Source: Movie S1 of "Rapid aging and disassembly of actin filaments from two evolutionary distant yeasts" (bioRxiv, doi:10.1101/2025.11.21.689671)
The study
The authors compare purified actin from fission yeast (Schizosaccharomyces pombe, SpAct1), budding yeast (Saccharomyces cerevisiae) and rabbit skeletal muscle. They follow single filaments in vitro by TIRF microscopy in microfluidic chambers and measure reaction rates at the barbed end, the more dynamic end of the filament.

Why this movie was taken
It is an example of the basic assay with SpAct1. There are no cells. Recombinant SpAct1, made in the yeast Pichia pastoris (N-terminally acetylated, histidine 73 unmethylated), is flowed at 0.5 µM with 0.25 µM ATP-ATTO488 over spectrin-actin seeds stuck to the glass. Filaments are held at the seed by their pointed end, aligned by the flow, and have a free barbed end. The signal, shown in white, is ATP-ATTO488, a fluorescent nucleotide carried by a small fraction of actin subunits. F-buffer, pH 7.4, about 25 °C. Single panel, cropped field; 82 frames, about 15 s apart, clock in min:s from 00:00 to 20:15. Scale bar 10 µm.

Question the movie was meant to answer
How does the length of individual SpAct1 filaments change over time at this actin concentration, and at what rate?

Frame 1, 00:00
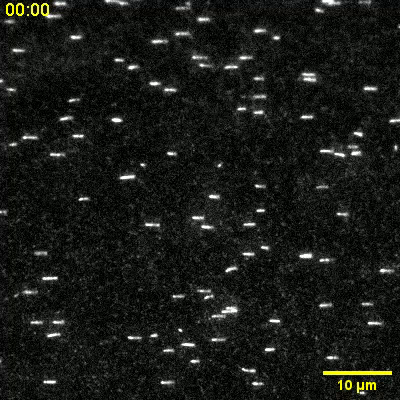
Each short filament is an actin polymer growing from, or ready to grow from, a spectrin-actin seed that holds its pointed end on the glass. Only the barbed end is free to exchange subunits with the solution. SpAct1 monomers carrying ATP add there at a rate proportional to their concentration and leave at a concentration-independent rate, so length change reports the difference. After assembly the subunits hydrolyse their ATP and release phosphate, so the filament behind the tip ages toward ADP-actin. The ATTO488 is on the nucleotide, so a labelled subunit carries its dye in the nucleotide pocket and the actin itself needs no chemical modification. Flow renews the monomers, keeping 0.5 µM nearly constant. In muscle actin this lies above the barbed-end critical concentration, roughly 0.1 µM; whether and how fast SpAct1 grows here is the question.

Several dozen filaments are already assembled, mostly about 1–2.5 µm long, or roughly 400–900 subunits at 370 per µm. Seeds are far shorter than this, so polymerization began before clock zero. Their shared orientation fits tethering at one end under flow. The similar lengths suggest near-synchronous starts; a few dots may be late starters or stuck dye. One frame gives no rate.

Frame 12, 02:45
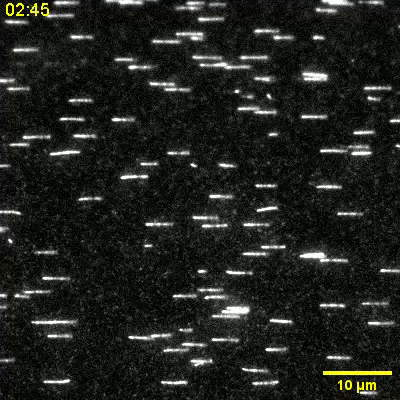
The SpAct1 filaments are elongating: at 0.5 µM, ATP-actin adds to the barbed end faster than it leaves. Isolated filaments go from about 1.5–2 µm to 3.5–4 µm, almost all of it at the downstream tip while the upstream end stays put, as expected for pointed ends held by seeds. The gain of about 1.9–2 µm in 165 s is roughly 0.7 µm/min, or 4–4.5 net subunits per second, close to that expected from published muscle-actin constants. Growth looks steady, and most long and short filaments gain similar lengths, consistent with one active end and flow-renewed monomer.

Several of the earlier dots have become filaments, so they were late starters; fresh short ones show that some seeds are only now beginning. Two neighbouring filaments now form one long line, probably by overlap rather than annealing. A few others vanish abruptly, more likely through detachment or breakage than depolymerization.

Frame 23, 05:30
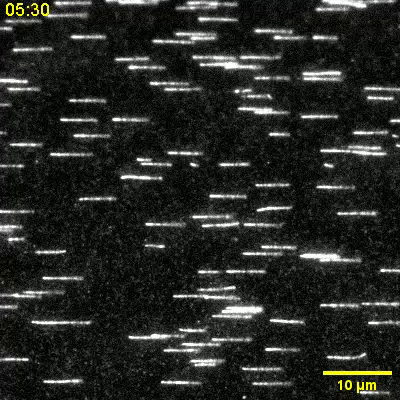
SpAct1 elongation continues at the same pace: most isolated filaments gain another 1.8–2 µm in 165 s, again about 0.7 µm/min or 4–4.5 net subunits per second, and the longer ones reach 5–6 µm. An unchanged rate as filaments lengthen argues against monomer depletion. It also fits control by the barbed-end tip, with the ageing interior probably contributing no loss while that tip keeps growing. The upstream ends stay fixed, so there is still no sign of pointed-end loss.

Initiation remains staggered: one seed shows only a speck around 04:30, then carries a filament of about 1.2 µm by 05:30. Short late starters mostly gain as much as older filaments, so they differ in start time rather than rate. Two short filaments end the interval little longer than they began only because each is lost between 04:00 and 04:30 and a new one then grows from the same spot at the usual rate, so a seed or stub probably survived. One bright speck never lengthens and may be an aggregate or a blocked seed.

At least two multi-micron filaments disappear whole while their neighbours keep growing, and nothing regrows there by 05:30. That suggests loss from the seed or glass, or a break near the anchor, rather than depolymerization.

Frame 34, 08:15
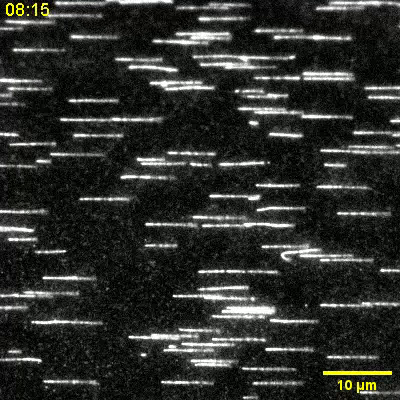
SpAct1 keeps elongating at the same net rate: isolated filaments gain about 1.8–2 µm in 165 s, again near 0.7 µm/min or 4–4.5 subunits per second, and many now measure about 7–8 µm. Short late starters keep pace: two that were about 1.2 µm long are now about 3 µm, and a seed carrying only a speck now bears a 2 µm filament. Their delay therefore lay in starting, not in a slower barbed end.

One filament of about 4.4 µm does not lengthen while its neighbours do. It has not shortened either, so its barbed end is probably blocked, perhaps by a stuck or damaged tip, rather than depolymerizing.

Another filament, about 6.5 µm long, lets go of its seed around 07:00, and its upstream end now lies about 5 µm downstream, just short of where its tip had been. A short free arm points upstream from that spot, is bent back by the flow into a hook, and lengthens from about 1 to 2 µm by 08:15. The filament has therefore probably swung around a point stuck to the glass near its tip, leaving the barbed end facing upstream and still adding subunits. Several long lines are neighbours whose growing tips have reached the next seed, which fits overlap without needing annealing.

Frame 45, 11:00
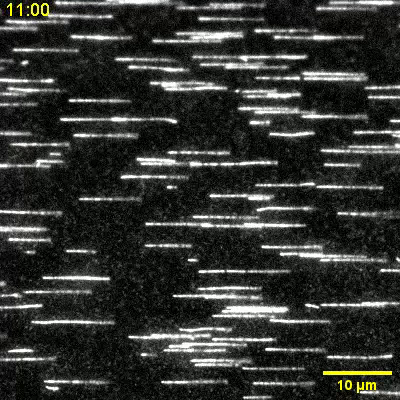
SpAct1 barbed ends keep adding ATP-actin at an unchanged net rate: isolated filaments gain about 1.8–2 µm in 165 s, still near 0.7 µm/min or 4–4.5 subunits per second, and many reach 9–10 µm. Elongation therefore remains independent of length. Fresh short filaments, one seen first as a speck around 09:15, show that initiation is still staggered.

The non-growing 4.4 µm filament moves downstream by its own length between 09:15 and 09:30 without shortening, its new upstream end lying where its tip had been. Its pattern of sparse labels is now mirrored, so it swung around a glass-stuck barbed end after its seed-side hold failed. That explains its arrested growth, and the stable length gives no sign of rapid pointed-end loss. The hooked filament's free arm keeps lengthening, to about 3.5 µm by 10:15, as expected for a growing barbed end. By 10:30 that arm is gone and only the straight part remains, so it probably snapped at the bend.

Elsewhere a filament of nearly 8 µm disappears and a filament of about 1.5–2 µm now extends from the same anchor, after a gap with nothing visible, so its seed or a very short stub probably survived and regrew.

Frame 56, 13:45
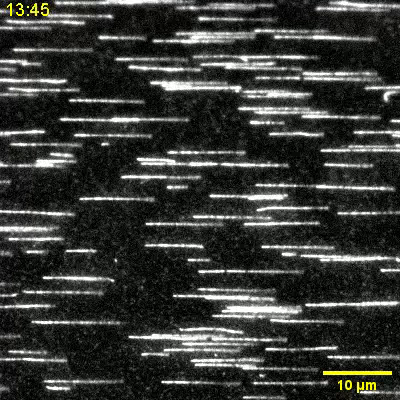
SpAct1 barbed ends still add ATP-actin at about 0.7 µm/min, or 4–4.5 net subunits per second: isolated filaments gain another 1.8–2 µm, and many now reach about 11 µm. Dark gaps in the sparse labelling of one filament line keep their distance from its upstream end while its tip advances, so new subunits join at the tip. A speck that becomes a filament of about 1 µm shows initiation continuing.

In a long line, the middle filament vanishes between 11:30 and 12:00 while its neighbours remain and keep growing, supporting overlap rather than annealing. The filament that swung round and lost its hook grows upstream from the break until the flow bends the new arm over at about 11:45. It hooks again, which confirms that its barbed end faces upstream. By 13:00 only a piece of about 1.6 µm remains at the anchor, and it then lengthens downstream, so the filament probably broke at the bend and left its barbed-end arm attached. Another filament at the field edge forms a similar lengthening hook.

One tip grows normally until about 11:45, then stops and stays bent, probably caught on the glass; the tip of a second, overlapping filament keeps advancing along it. The older 4.4 µm arrested filament still neither grows nor shortens, consistent with a blocked barbed end and negligible pointed-end loss.

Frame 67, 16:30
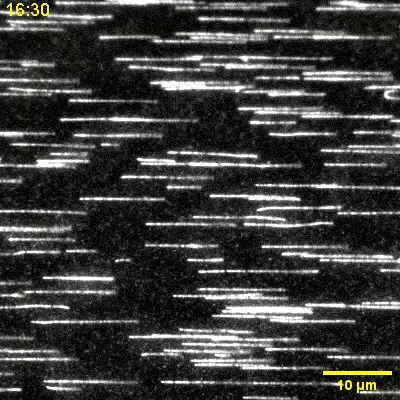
SpAct1 barbed ends are still in steady net assembly: most isolated filaments gain about 1.6–2 µm in 165 s, near 0.7 µm/min or roughly 4–4.5 subunits per second, and many are now 12.5–13.5 µm long. The rate has held for over 16 min although most of each filament has probably aged to ADP-actin, so the ATP-bearing tip still sets it. Young filaments match this: a speck beside the older ones at 13:45 is now about 2 µm long, so seeds are still starting late.

Three filaments have gained nothing: the 4.4 µm one, the 10 µm one stopped since about 11:45, and one of about 6 µm. None shortens, which fits stuck or blocked barbed ends better than a shortage of monomer. The 10 µm filament's bent tip straightens only at 16:15, as the tip of the overlapping filament beside it draws level, so it is too early to say whether growth will resume.

One filament of about 12 µm disappears whole between 14:15 and 14:30, more likely by detachment or breakage near its anchor than by depolymerization; nothing has regrown at its seed.

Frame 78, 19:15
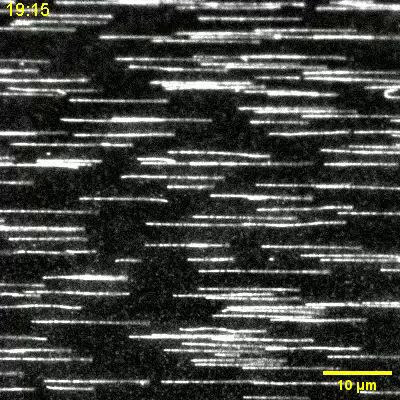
SpAct1 filaments remain in steady net assembly at the barbed end: most isolated filaments gain about 1.6–1.9 µm in 165 s, or 0.6–0.7 µm/min, and many now measure 14–16 µm. This is at the lower edge of earlier estimates but within the uncertainty of locating dim tips. Filaments about 2–2.5 µm long at 16:30 gain similar amounts, so length still does not set the rate. Growth of individual filaments since clock zero averages about 0.69 µm/min, or roughly 4.2 net subunits per second.

The 10 µm filament line, stopped since about 11:45, extends past its old stopping point to about 12.5 µm. Its new part is about as bright as two filaments together, so the released barbed end has probably resumed growth alongside the overlapping neighbour.

One filament of about 12.5 µm nearly stops by 17:00, its tip bent aside while its neighbours grow, so its barbed end probably caught on the glass. The arrested 4.4 µm and 6 µm filaments keep their lengths, giving no sign of rapid loss from either end.

Another filament vanishes between 18:15 and 18:45, leaving its neighbour intact, as expected for detachment, and a speck then appears at its anchor. A separate speck appearing around 18:00 has not clearly elongated by 19:15; it may be a stuck aggregate or a seed only now starting growth.

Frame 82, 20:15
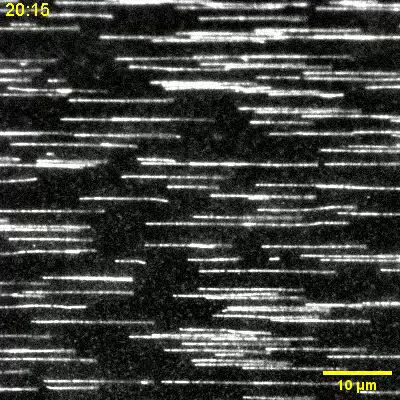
SpAct1 barbed ends are still in net assembly as the movie ends: isolated filaments gain about 0.6–0.8 µm in 60 s, consistent with the earlier rate, and the older ones reach 15–16 µm. From roughly 2 µm at clock zero, that averages about 0.69 µm/min, or roughly 4.2 net subunits per second at 0.5 µM. A single concentration cannot separate the on- and off-rates.

Of two isolated specks at 19:15, one is now a filament of more than 1 µm, so it was a late-starting seed. The other also lengthens slightly; it sits at the anchor of a filament lost around 18:30–18:45, so it is probably regrowth from the same seed. The arrested filaments of about 4.4, 6 and 12.5 µm neither grow nor shorten, again fitting stuck or blocked barbed ends.

A filament of about 11 µm vanishes between 19:15 and 19:30 and another of about 15 µm between 19:45 and 20:00, both probably by detachment. Another line loses much of its length between 20:00 and 20:15, leaving separate pieces, far too fast for subunit loss; it probably broke, or an overlapping filament detached.

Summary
Spectrin-actin seeds hold SpAct1 filaments by their pointed ends, so length reports the balance of ATP-actin addition and loss at the free barbed end. Flow keeps renewing the 0.5 µM monomer. At 00:00 most filaments are 1–2.5 µm long and so have already started. They then lengthen steadily at their downstream tips while the upstream ends stay fixed: a representative filament measures about 1.8 µm at 00:00, 5.6 µm at 05:30, 9.6 µm at 11:00, 13 µm at 16:30 and 15.6 µm at 20:15. The interior has probably aged to ADP-actin, but the rate falls little if at all, so the tip sets it.

New filaments keep starting throughout and grow about as fast as old ones. A minority stop growing without shortening, including one of 4.4 µm and one of 6 µm. Others vanish whole within one frame interval, for example between 19:45 and 20:00, or swing downstream around a glass-stuck point near the tip. These losses fit detachment or breakage rather than depolymerization.

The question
Individual SpAct1 filaments lengthen almost linearly at 0.5 µM, by about 0.69 µm/min (most between 0.65 and 0.71), or roughly 4.2 net subunits per second at 370 subunits per µm. The representative filament gains about 3.5–4 µm in each 5.5 min interval and about 2.5 µm in the last 3.75 min. The rate in the last third is about 5% lower, which is within the uncertainty of dim tips and overlapping neighbours.

The movie answers the question clearly for net elongation at this concentration, setting aside arrested filaments. It cannot separate on- and off-rates, give the critical concentration, or compare species. Published muscle-actin values, about 10 per µM per second and a critical concentration near 0.1 µM [PMC3181223], predict about 4 subunits per second, but no muscle actin is shown here.

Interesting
1. Some filaments swing round and their barbed ends then grow against the flow. The 4.4 µm filament moves downstream by its own length around 09:15–09:30 with its label pattern mirrored, so it swung around a stuck tip. Another does so around 07:00 about 1 µm short of its tip; the free upstream arm lengthens, bends back into a hook and is lost by 10:30. A new arm then grows upstream from the break and hooks again. I am confident of the reversal; breakage at the sharp bend is probable. A polarity mark, such as a two-colour filament, would test it.

2. Starts are staggered for 20 min despite constant monomer, and part of this is regrowth. At least three spots start a new filament after losing one, one of them twice (after 08:15 and after 18:30). At several other spots nothing returns, so some losses probably take the seed and others leave it or a short stub. First-time late starters may be slow seeds or nuclei arriving in the flow. Labelled seeds and a seed-free control would help.

3. Arrest may be reversible. One filament stops at about 10 µm near 11:45, straightens at 16:15 and its line then extends to about 13 µm by 20:15. A second, overlapping filament's tip arrives there at the same moment, so length alone does not prove a restart, but the new part is as bright as two filaments. I am moderately confident that both grow. Release from the glass is plausible; recovery from a light-induced block is an alternative. Changing surface passivation and light dose separately would test both.

